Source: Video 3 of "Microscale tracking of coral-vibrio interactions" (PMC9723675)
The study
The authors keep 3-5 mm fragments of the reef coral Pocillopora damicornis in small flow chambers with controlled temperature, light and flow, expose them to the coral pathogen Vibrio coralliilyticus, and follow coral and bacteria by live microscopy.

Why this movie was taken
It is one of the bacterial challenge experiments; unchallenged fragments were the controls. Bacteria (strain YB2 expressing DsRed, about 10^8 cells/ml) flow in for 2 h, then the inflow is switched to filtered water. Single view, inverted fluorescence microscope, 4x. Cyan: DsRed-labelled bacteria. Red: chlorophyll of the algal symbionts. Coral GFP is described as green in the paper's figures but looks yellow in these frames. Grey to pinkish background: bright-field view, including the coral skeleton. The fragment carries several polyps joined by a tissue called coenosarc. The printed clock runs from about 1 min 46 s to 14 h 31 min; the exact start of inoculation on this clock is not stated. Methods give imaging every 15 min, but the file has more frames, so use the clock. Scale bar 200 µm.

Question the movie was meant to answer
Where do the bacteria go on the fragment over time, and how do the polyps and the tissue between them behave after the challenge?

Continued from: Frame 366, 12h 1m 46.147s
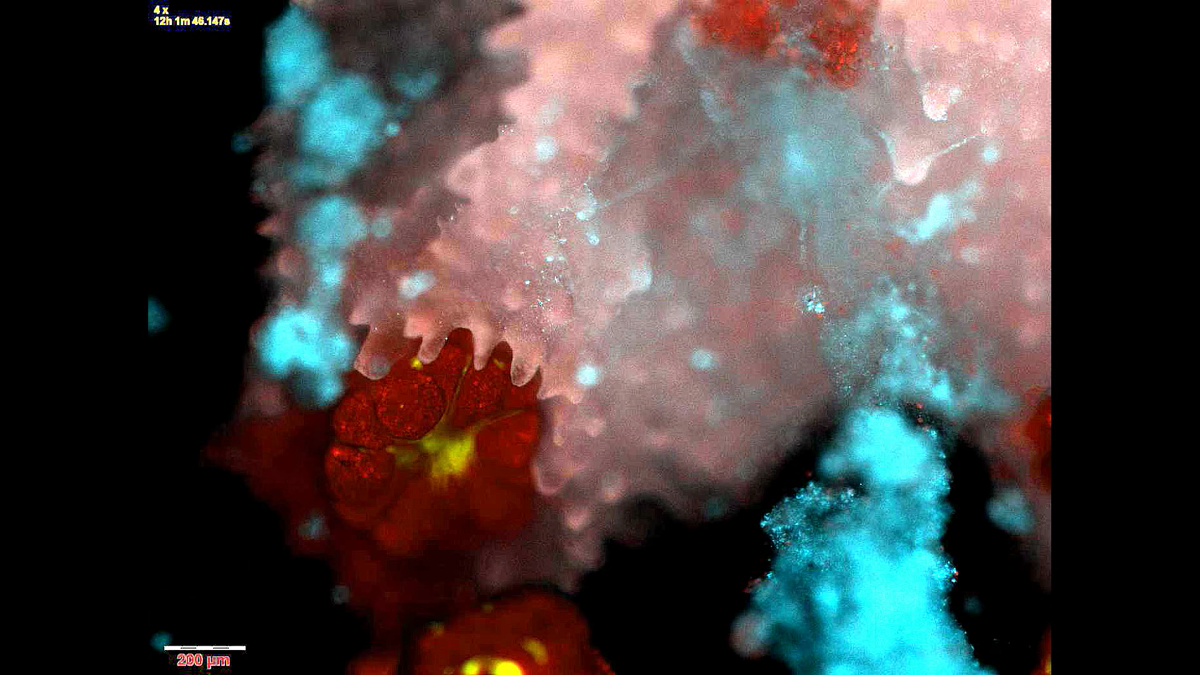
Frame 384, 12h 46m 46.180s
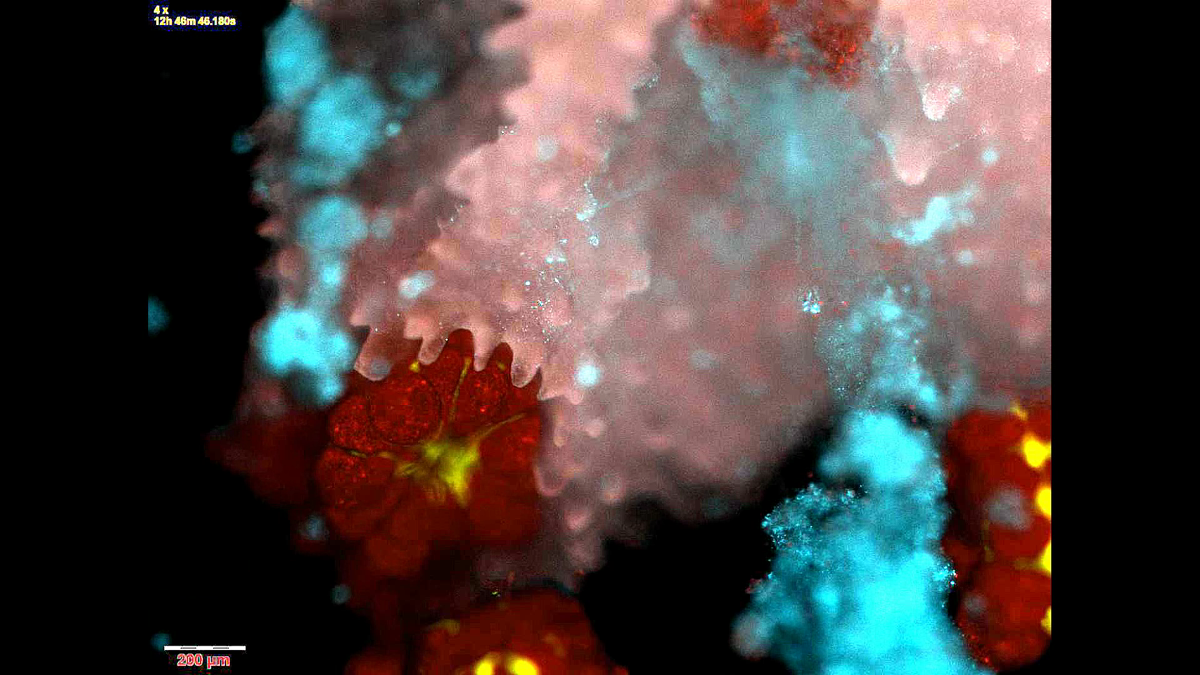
Whole polyps are still swinging around the fragment while the bacterial mass stays anchored. At the far margin, a GFP-streaked edge comes in by 12 h 16 min and is gone by 12 h 31 min. By 12 h 46 min a large algae-rich polyp, with a row of GFP spots probably at its tentacle bases, lies against the mucus-bound DsRed. The mass scarcely deforms, and a dim patch now over the polyp was already there when the polyp was absent, so it is not a bacterial coat.

The crown beneath the lowest polyp also sinks almost out of view by 12 h 31 min and returns by 12 h 46 min. Both retreating together suggests a shared push, probably flow rocking loosened or tethered polyps, though independent contractions sampled every 15 min could coincide. Attachments remain unseen.

The lowest polyp holds its place and refills modestly: its tentacles press together and the GFP lines between them lengthen. The third polyp's motionless algae keep fading, as remains rather than a living polyp would. Diffuse DsRed over the skeleton weakens, but about thirty fixed DsRed points persist on the bare ridge, so attached bacteria outlast the looser film.

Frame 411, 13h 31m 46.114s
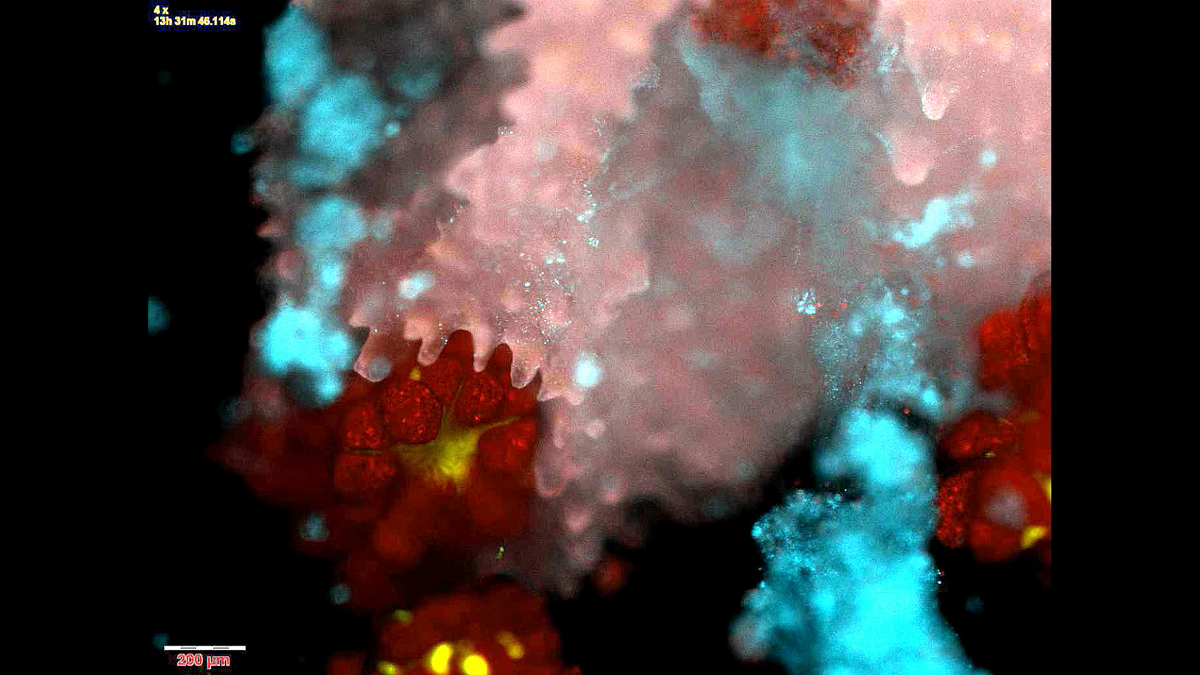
The polyps keep flexing and turning, now less in step, while the mucus-bound bacteria yield only slightly. At the far margin, the GFP-bearing side of the large polyp turns mostly out of view by 13 h 1 min, then returns by 13 h 16 min as a sharp, branched row between tentacle bases, with a second GFP-edged, algae-rich body beyond it. By 13 h 31 min the row has turned away again and separate tentacles point toward the mucus. The crown beneath the lowest polyp stays in view throughout, sliding outward and showing more GFP spots. That weakens the earlier idea of a shared push by flow; separate tethers or muscle contractions fit better, though no base is visible.

The DsRed mass shifts roughly 10-20 µm away from the marginal polyp by 13 h 16 min, different parts by different amounts, and stays there, as soft, anchored mucus would if nudged. No bacterial coat appears on the polyps, while DsRed points on the bare ridge continue to increase.

The lowest polyp stays in place and partly deflates by 13 h 31 min: its tentacles shrink and separate while its GFP star stays open. The third polyp's granular remains fade further without moving.

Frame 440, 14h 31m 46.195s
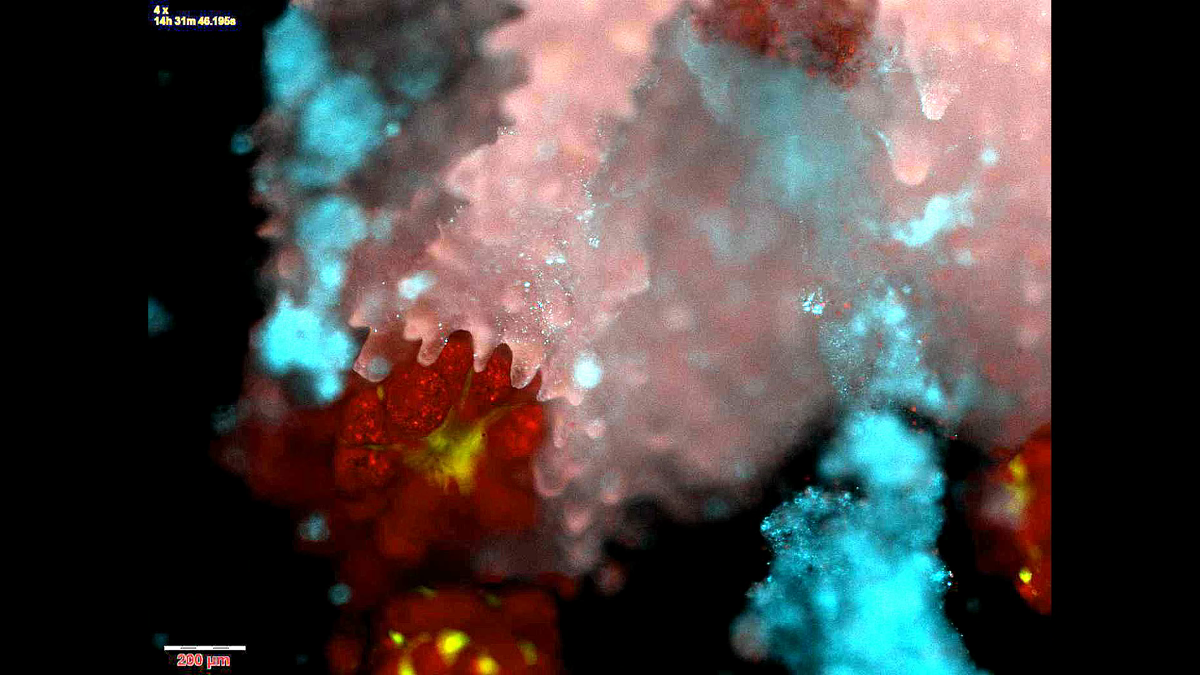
The DsRed mass springs back once the marginal polyp leaves it, supporting the idea that the polyp had been pressing on soft, anchored mucus. By 13 h 46 min that polyp is almost out of view, and the mass has moved roughly 10-20 µm into the space it left. A dim patch stays where the polyp had been, so it was not a bacterial coat.

The marginal polyp partly returns by 14 h 1 min, withdraws by 14 h 16 min and returns again. The crown beneath the lowest polyp also sinks at first, but then keeps rising, so a shared push by flow cannot explain all their movement. The lowest polyp refills: its tentacles swell and its GFP lines lengthen.

By the end the visible coenosarc is gone without sign of regrowth, and the polyps have diverged. The lowest stays in place and cycles its volume, the marginal ones move intact, as in bail-out, and the third is a still, fading algal heap without GFP, probably dead. The unchallenged fragment in this study kept its coenosarc for 15 h, which supports a role for the bacteria without proving it. DsRed remains in the large deposits and in dozens of fixed points on the bare ridge; sparse cells in tissue could escape detection at 4x.

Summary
The coral collects bacteria at its polyps and in mucus-like material, loses its connecting tissue, and its polyps then meet different fates. At 1m 46s, algae-bearing coenosarc links the polyps. DsRed bacteria arrive by 16 min and form clumps at the oral ends by 31 min to 1 h, probably concentrated by cilia and mucus. From 46 min to 2 h some clumps move outward and join strands, which fits the expulsion of laden mucus described for this coral (PMC6462045), though flow may help. Free bacteria wash out by 2 h 31 min, but bound ones stay.

Between 2 h 16 min and 3 h the coenosarc between the viewed polyps disappears, baring sharp spines; blurred tissue at the fragment tip thins later, by 4 h 46 min. The edge polyp leaves a dark, apparently empty cup at 5 h 46 min and the field by 6 h 1 min. An algae-rich ring lies in open water at 8 h 16 min. The third polyp loses its GFP by about 6 h 31 min, stops moving by about 8 h and becomes a granular algal heap that fades to 14 h 31 min, so it probably dies. The lowest polyp keeps its place and still inflates and contracts at the end. From about 7 h, DsRed points multiply on the bare skeleton.

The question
The movie answers the question in large part. Dense bacteria go first to oral clumps (31 min to 1 h), then to mucus-like strands and a marginal mass (2 h). The large deposits persist to 14 h 31 min; when the fragment shifts briefly at 11 h 31 min most stay still, so they are probably anchored to the chamber wall. Fine DsRed points move with the skeleton, so bacteria do colonize bared skeleton. No polyp gains a visible coat, but sparse cells in tissue could escape detection at 4x.

The coral's behaviour is clear in outline: expulsion, coenosarc loss, then probable death of one polyp, survival of another and probable bail-out of others. Detachment is supported by the emptied cup (5 h 46 min) but never seen directly. An unchallenged fragment kept its coenosarc and moving polyps for 15 h, and a challenged one that stayed asymptomatic also kept its tissue. That supports the bacteria as the cause, but these are single fragments.

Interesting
1. The coenosarc between the viewed polyps fails within about 45 min, without dense DsRed on it and as free bacteria wash out. A diffusible bacterial product, or the coral's own withdrawal of tissue as in bail-out, could cause this. The timing is fairly certain; the cause is not. Killed bacteria, cell-free medium and a sham inflow switch would help separate these.

2. Polyps in one fragment diverge: the lowest still changes volume more than eleven hours after its links are lost, while the third loses GFP, form and movement. The lowest has probably sealed its gut cavity or keeps a hidden connection. The third had DsRed at its centre until about 4 h 46 min, which may matter, but one polyp cannot show that. I am confident of the divergence, less so of its reason. Viability dyes and dye placed in the gut would tell.

3. Fixed DsRed points on one bare patch of about 0.6 by 0.5 mm rise from a handful at 6 h 16 min to about 13 at 7 h 46 min, 27 at 10 h 31 min and 45 at 14 h 31 min, and single points brighten in place. Focus on the skeleton was otherwise steady, so growth or settlement is likely; which of the two is open. A clump beside the lowest polyp also roughly doubles in DsRed between 4 h 16 min and 10 h 31 min under clean inflow. Higher-magnification imaging with a growth reporter would separate growth from settlement.

